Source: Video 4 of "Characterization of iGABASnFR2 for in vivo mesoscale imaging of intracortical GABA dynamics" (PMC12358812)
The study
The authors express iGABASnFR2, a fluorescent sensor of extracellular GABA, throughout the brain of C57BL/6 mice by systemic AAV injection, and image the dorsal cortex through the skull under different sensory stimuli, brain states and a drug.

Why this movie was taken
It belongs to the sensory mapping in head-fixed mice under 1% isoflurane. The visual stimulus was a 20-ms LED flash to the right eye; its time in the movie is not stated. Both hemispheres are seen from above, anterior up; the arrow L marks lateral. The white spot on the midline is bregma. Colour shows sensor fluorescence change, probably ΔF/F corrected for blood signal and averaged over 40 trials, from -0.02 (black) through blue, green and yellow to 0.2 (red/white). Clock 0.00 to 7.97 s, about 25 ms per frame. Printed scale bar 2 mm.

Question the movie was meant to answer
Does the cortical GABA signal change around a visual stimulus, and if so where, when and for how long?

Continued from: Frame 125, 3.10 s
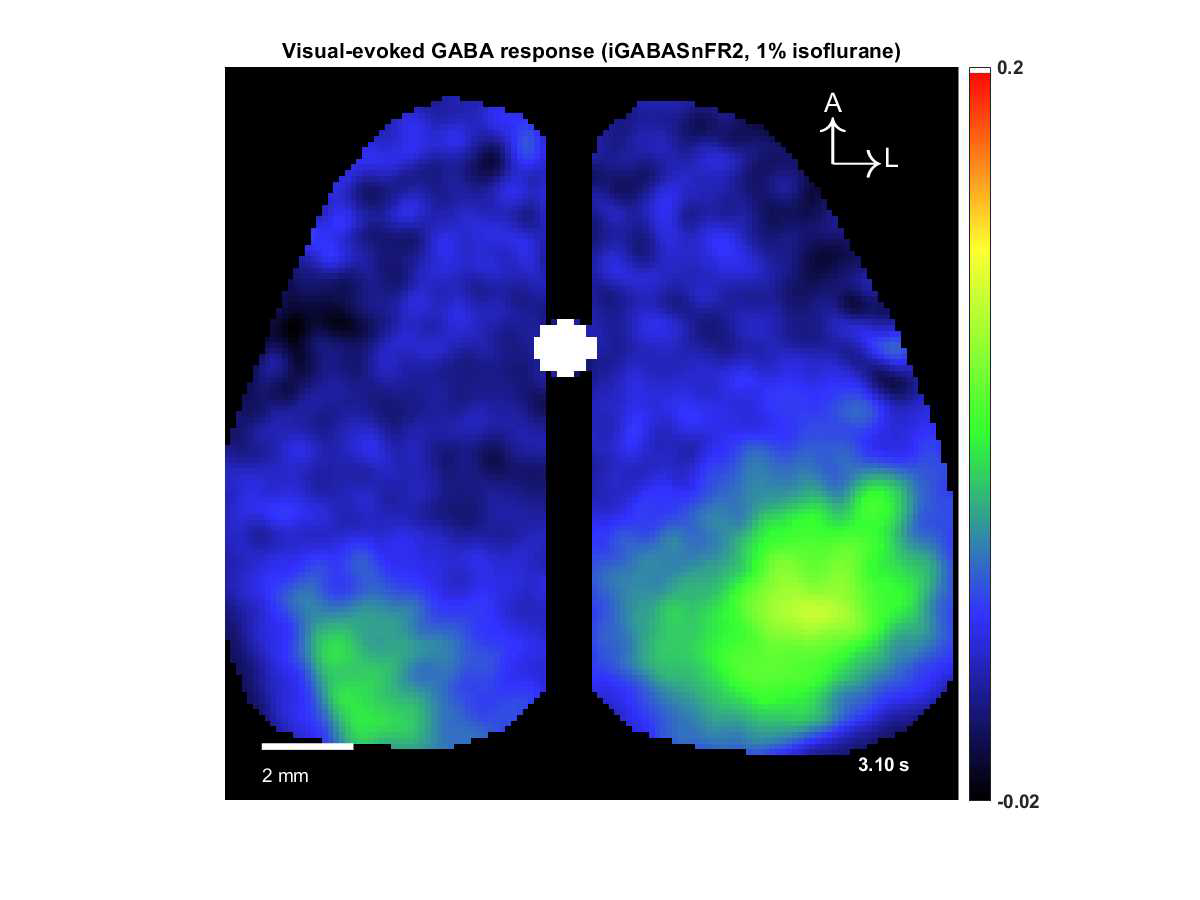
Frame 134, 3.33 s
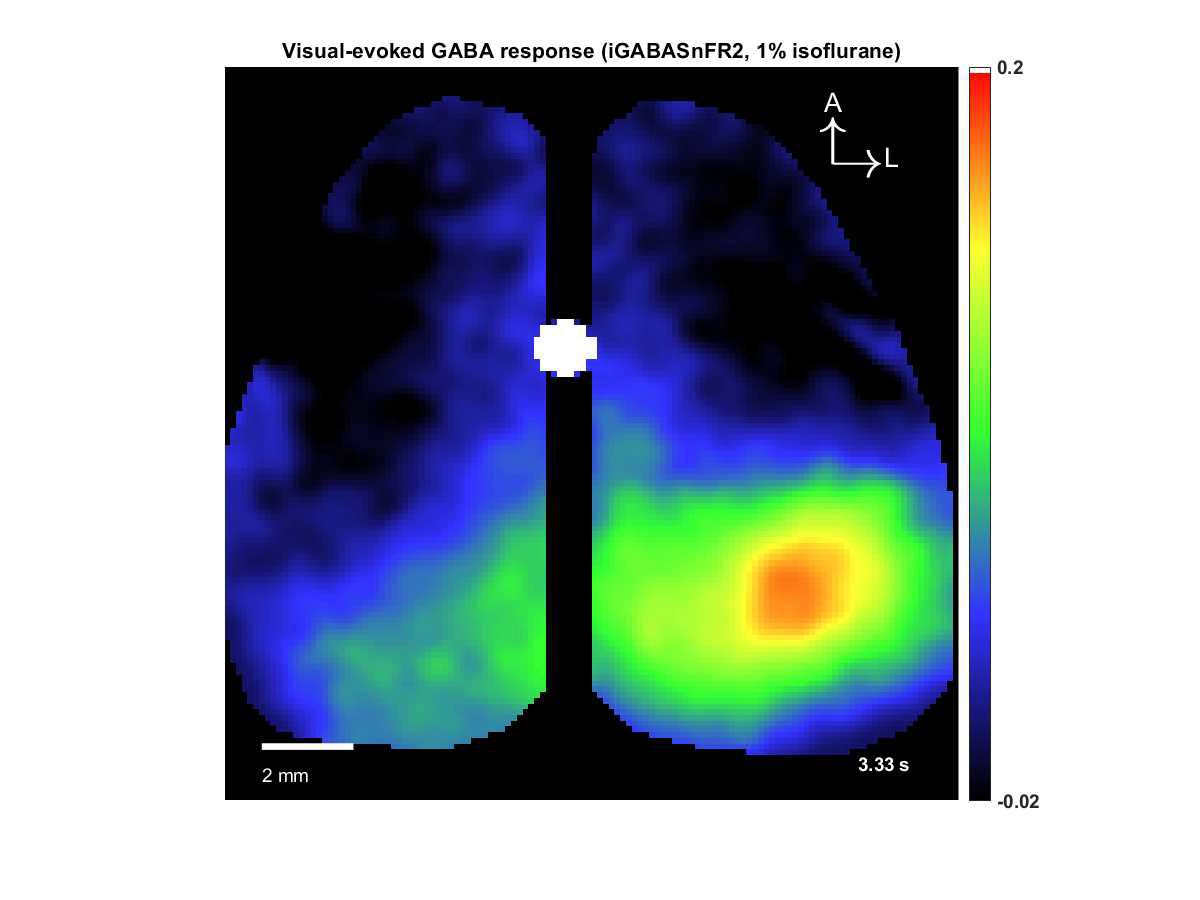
Visual cortex reaches its GABA peak and begins to decline, while the response extends medially. On the dominant side the core exceeds the 0.2 display limit by 3.15 s, is widest above it near 3.17-3.20 s, then drops to about 0.17 by 3.30 s and holds there to 3.33 s. Release thus outpaces clearance for roughly 150 ms after onset, although the sensor's own rise of some 40 ms in culture (PMC12999171) and temporal smoothing probably lengthen this. The decay probably combines waning interneuron firing with diffusion, GAT uptake and sensor unbinding.

The focal core probably marks primary visual cortex, surrounded by higher visual areas. On the weaker side, the posterolateral focus peaks near 0.12 and fades first, while signal near the midline rises by 3.25 s and remains. Medial visual and probably retrosplenial cortex engage later, reaching half their peak about 25-75 ms after the cores on both sides. That is consistent with relayed corticocortical drive rather than GABA diffusing across millimetres.

Frontal and lateral somatomotor cortex meanwhile falls below -0.02 in places on both sides. Reduced tonic release during a network down state is possible, but imperfect blood correction could also contribute.

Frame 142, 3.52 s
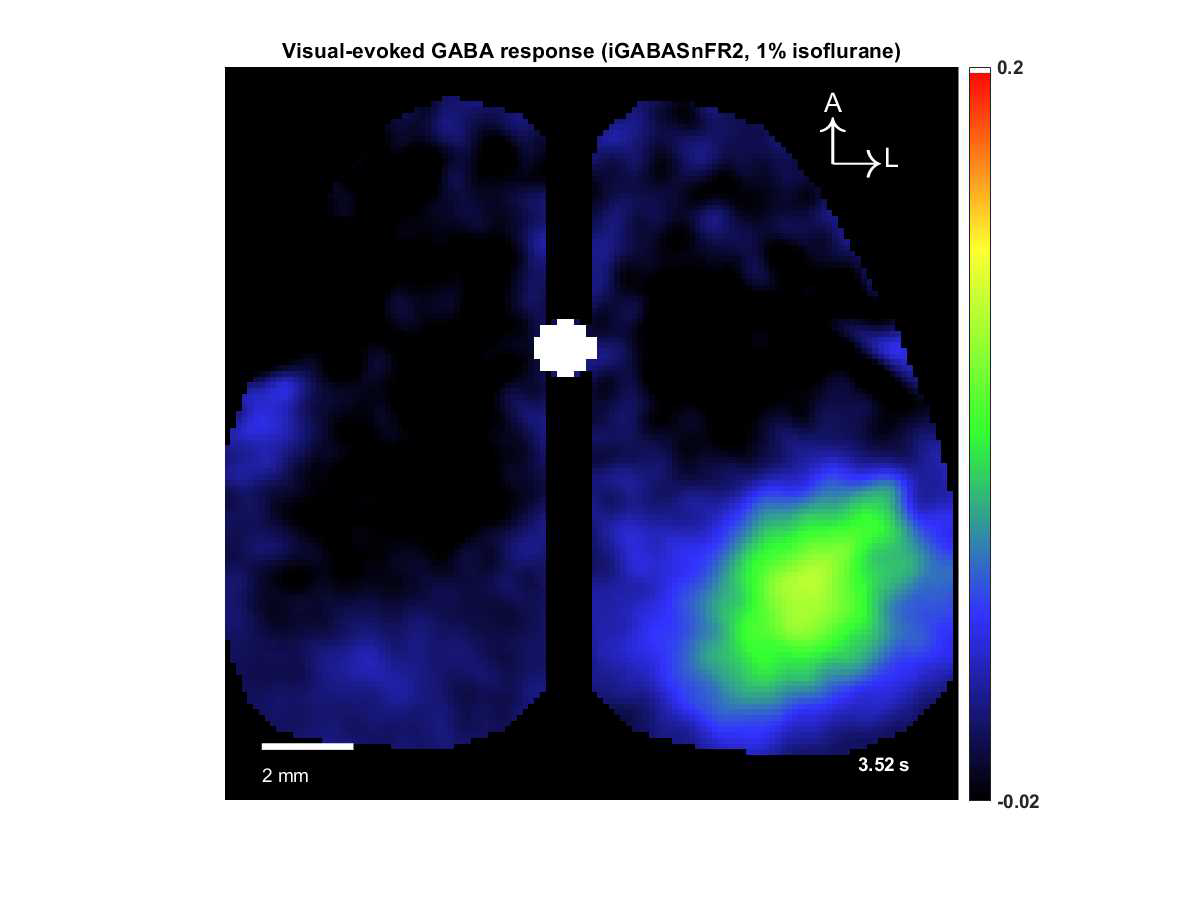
Visual cortex briefly stops losing its evoked GABA, then sheds it unevenly: most of the response collapses while a focus in the dominant hemisphere persists. Until about 3.40 s the core holds near 0.17 and dominant-side medial visual cortex near 0.11. Renewed release could balance clearance there, although smoothing near 5 Hz could leave a similar ripple. By 3.52 s the weaker side has fallen from about 0.06-0.08 to 0.01 or less, and dominant-side medial visual cortex to about 0.02, mostly within 100 ms. The core loses less, reaching about 0.12.

Uniform clearance would remove a similar fraction everywhere, so interneurons in probable primary visual cortex may still be releasing GABA, while the later-recruited medial network has gone quiet. Overloaded clearance could also prolong the core: in cortical slices, larger GABA loads persist longer (PMC13735383). The medial collapse is faster than the roughly 0.3 s those slices needed even after one stimulus, so a separate decrease in signal is probably superimposed.

The medial signals fade together on both sides, supporting a brief, shared relay. Meanwhile the somatomotor deficit deepens and reaches parietal cortex, especially on the weaker side. A post-stimulus down state with reduced tonic release would fit; incompletely corrected blood absorption is also possible, though half a second is early for it.

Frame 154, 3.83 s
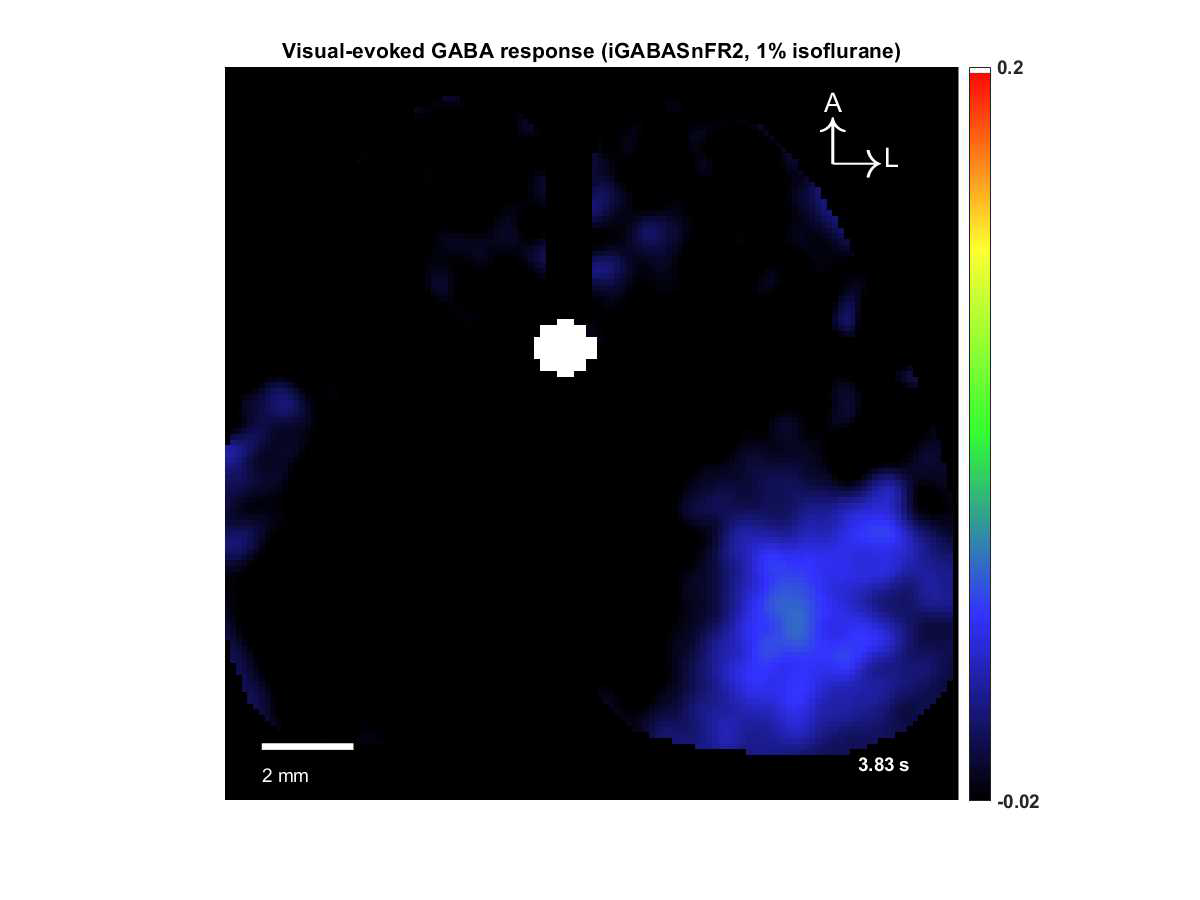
The evoked GABA in visual cortex drains away as most of the dorsal cortex drops below baseline. In the dominant hemisphere the core falls from about 0.12 at 3.52 s to 0.08 at 3.77 s, then to 0.05 by 3.83 s. As the surround fades, two foci stand out near 3.70 s: the probable primary visual core and a smaller anterolateral one, probably a higher visual area, although it lies close to the site raised before the flash. Both then shrink, suggesting that interneuron release is ending while GAT uptake continues.

Clearance alone should slow as GABA runs down, yet the last 50 ms are the fastest. Most other regions, including the opposite visual cortex, sink together to or below -0.02, so a widespread decrease is probably superimposed on local clearance. A cortical down state with less tonic release would fit. Incompletely corrected blood absorption is also plausible at this delay, although a purely local visual blood response would not explain such breadth. The display floor hides the true depth.

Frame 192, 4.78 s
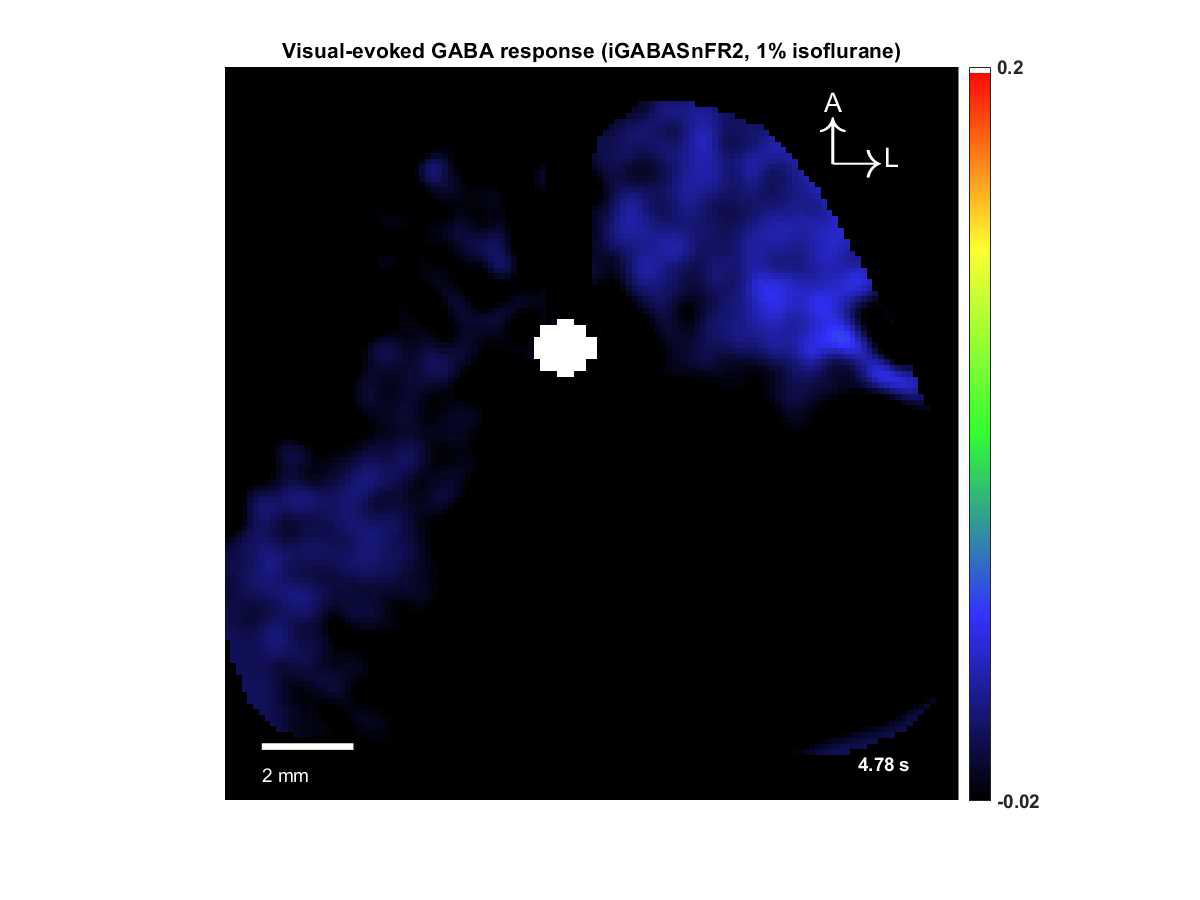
Visual cortex ends its evoked GABA response as nearly the whole dorsal cortex enters a prolonged undershoot. The last focus falls from about 0.05 to below -0.02 by 3.98 s, so the positive response lasts a little under 1 s. From about 3.95 to 4.70 s some 80-90% of the imaged cortex, in both hemispheres, lies at the display floor.

Dominant-side frontal cortex is the first to emerge, from 3.98 s, dims again near 4.60 s, then reaches roughly 0.01-0.03 with adjoining somatomotor cortex by 4.78 s. The opposite lateral and posterolateral cortex emerges mainly by 4.78 s, while dominant-side visual and parietal cortex stays at the floor.

GAT uptake can end the pulse, but going below baseline also requires less tonic release or a non-GABA signal. A lasting down state would fit the breadth of the deficit. Incompletely corrected absorption by extra blood would fit the delay, and a thin lateral streak resembles a vessel, yet a purely local visual blood response would not explain such breadth. The study's whisker and limb recordings also fall below baseline over the activated cortex, about 0.4-0.7 s after onset, so an undershoot is not peculiar to the flash. Down state and blood absorption could coexist.

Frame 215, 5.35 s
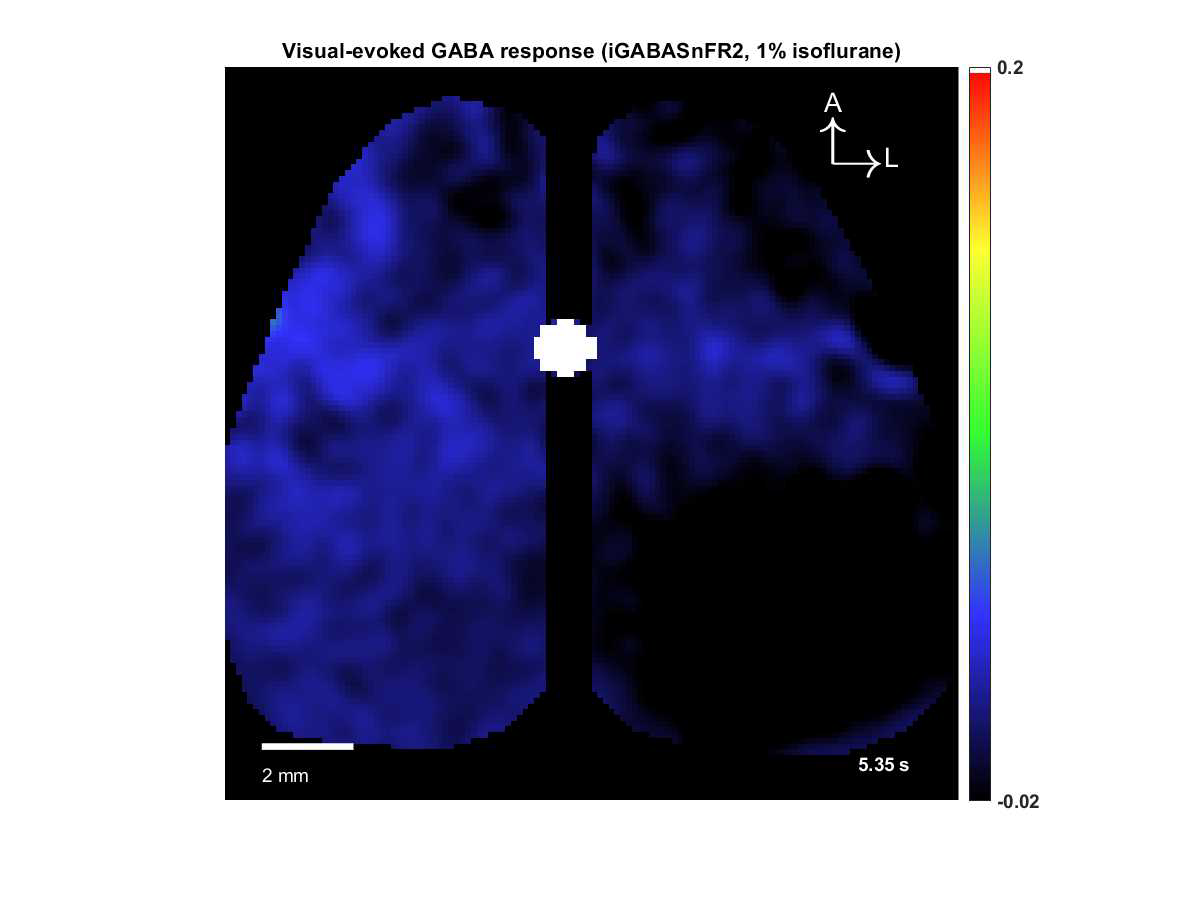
Rapid bilateral fluctuations in the GABA signal resume over most of the cortex, while visual cortex in the dominant hemisphere stays in its undershoot. Frontal and somatomotor cortex on that side climbs to about 0.04-0.05 by 4.88 s, and the opposite hemisphere follows more weakly through 4.97-5.05 s. Both sink together toward the display floor by 5.25 s. By 5.35 s the opposite hemisphere, including its visual cortex, has rebounded to about 0.01-0.03, and dominant-side somatosensory and anterior parietal cortex has risen too.

Swings this quick outpace typical blood-flow changes, so alternating network states with rising and falling interneuron release are likely. The fall within about 0.2 s is also quick for GABA, which in cortical slices takes hundreds of milliseconds to clear (PMC13735383), so breathing or residual pulsation could contribute.

The deficit has contracted to a rounded territory over the most strongly activated cortex, more than 2 s after response onset. This weakens a widespread down state as its sole explanation and favours local blood-volume absorption left by incomplete correction, although local suppression of tonic release remains possible. Fluctuations there may continue unseen below the display floor.

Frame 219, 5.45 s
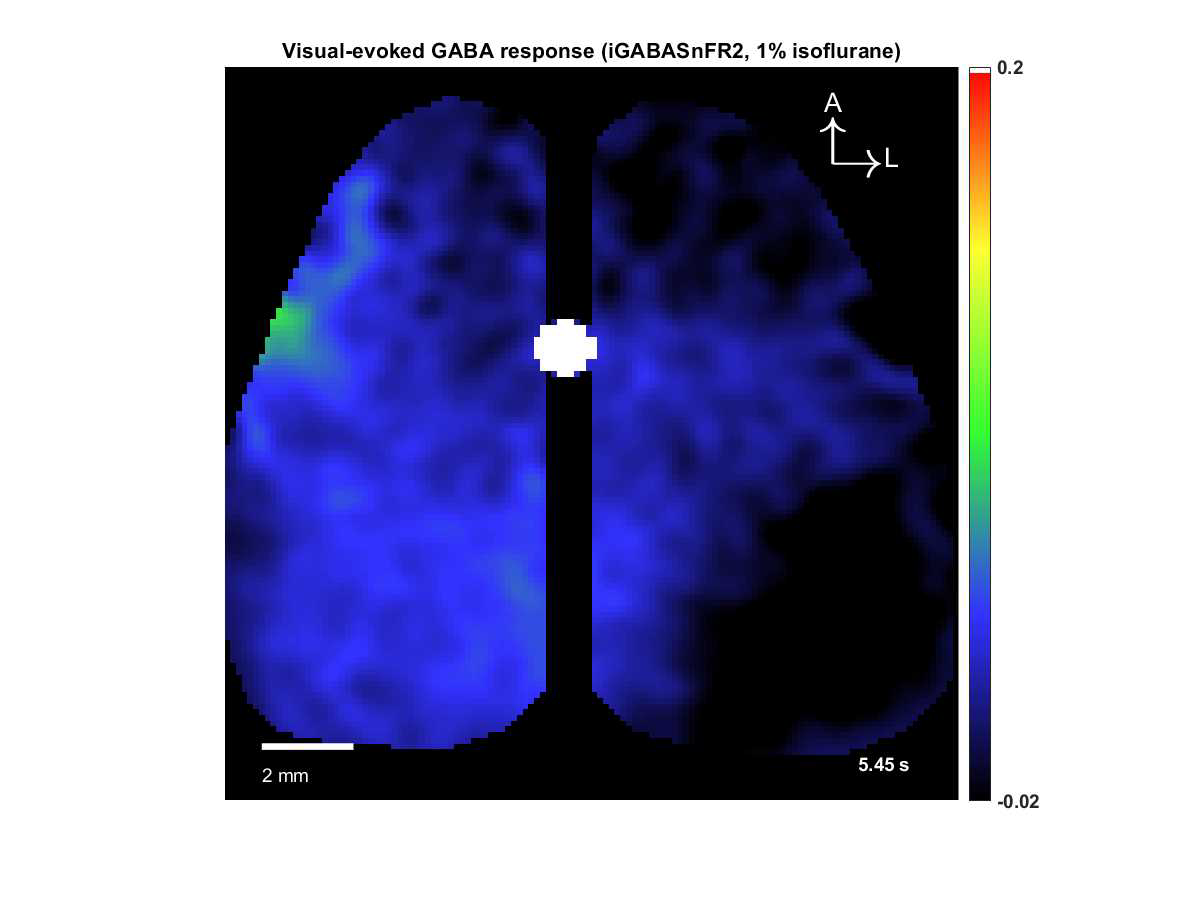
The posteromedial cortex of both hemispheres gains extracellular GABA in a fast, shared surge, probably as interneurons are recruited faster than their output can be cleared. Between 5.35 and 5.45 s the opposite hemisphere's visual and retrosplenial cortex climbs from about 0.01 to 0.03-0.04, with about 0.05 beside the midline. Dominant-side retrosplenial and medial visual cortex rises in step, from near the display floor to about 0.02-0.03, while frontal cortex there dims slightly. A spontaneous up state could do this, since the surge near 1 s was larger and came before the flash, but the two maps match only loosely. A rebound after the evoked response is also possible: the study's whisker and hindlimb recordings show a bilateral rise at this delay that exceeds their earlier fluctuations.

The dominant-side deficit retreats laterally by millimetres within 100 ms, too fast for blood volume to normalise. A quick GABA rise probably adds to a slower deficit and lifts its shallower medial part above the floor, so the earlier boundary did not mark a fixed territory. The lateral visual core remains hidden.

The opposite anterolateral margin reaches about 0.08-0.09, with a thin anterior streak; this recurrent edge site could reflect vascular or motion residue.

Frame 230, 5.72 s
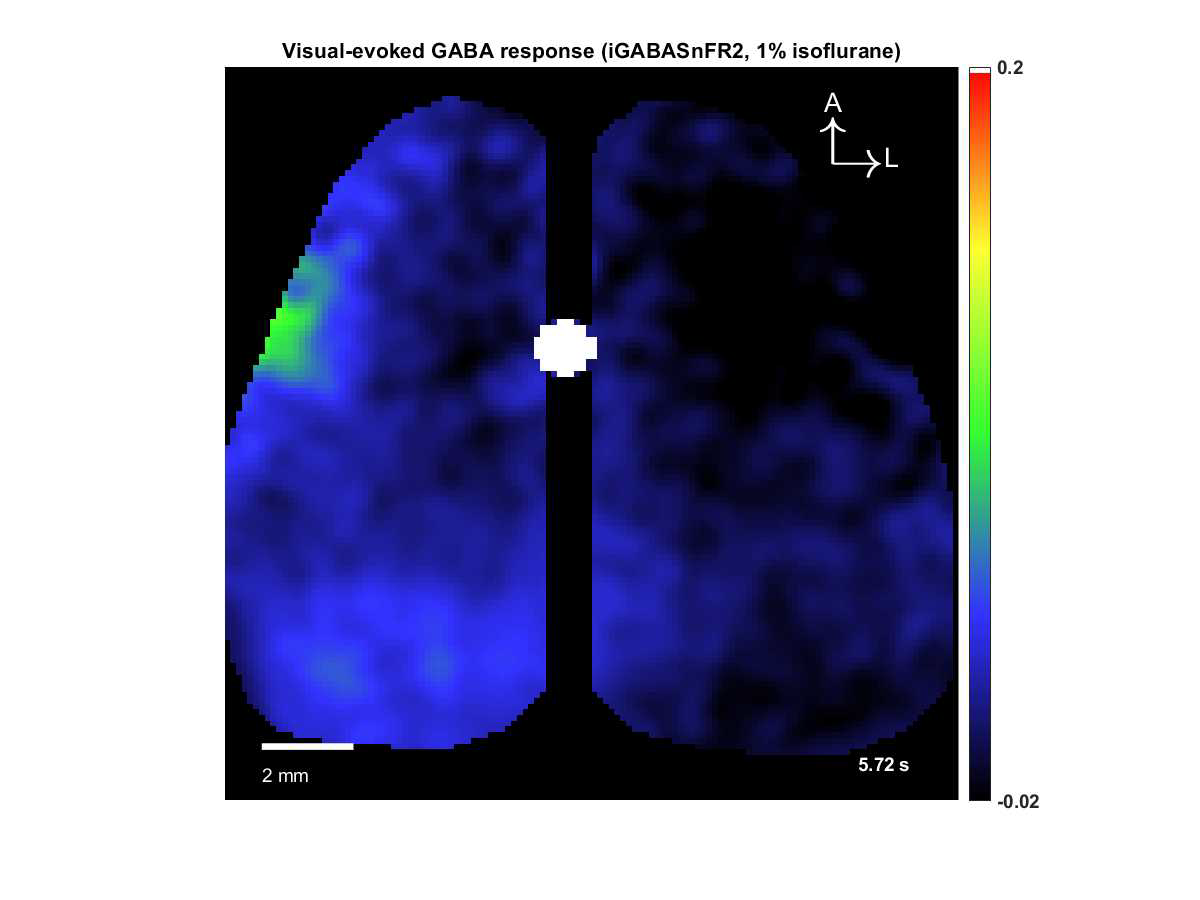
Visual cortex in the dominant hemisphere climbs out of its undershoot while the shared surge moves posteriorly and then fades. The deficit shrinks laterally by 5.50 s and is largely back above the display floor by 5.60 s, about 2.6 s after response onset. Meanwhile the opposite visual cortex rises to about 0.05 near 5.60-5.63 s, so part of this lift is probably a bilateral posterior up state recruiting interneurons.

After 5.63 s the opposite visual cortex eases to about 0.04, yet dominant-side visual cortex holds near zero or slightly below, and its last dark patches keep filling. That suggests the slower deficit is itself easing, as blood volume normalises or tonic release recovers, although another dip could follow.

Somatomotor cortex on the dominant side instead sinks below -0.02 by 5.72 s, probably entering a local down state as GAT uptake outpaces release. The opposite anterolateral margin stays near 0.1 as its surroundings dim, so its origin remains doubtful.

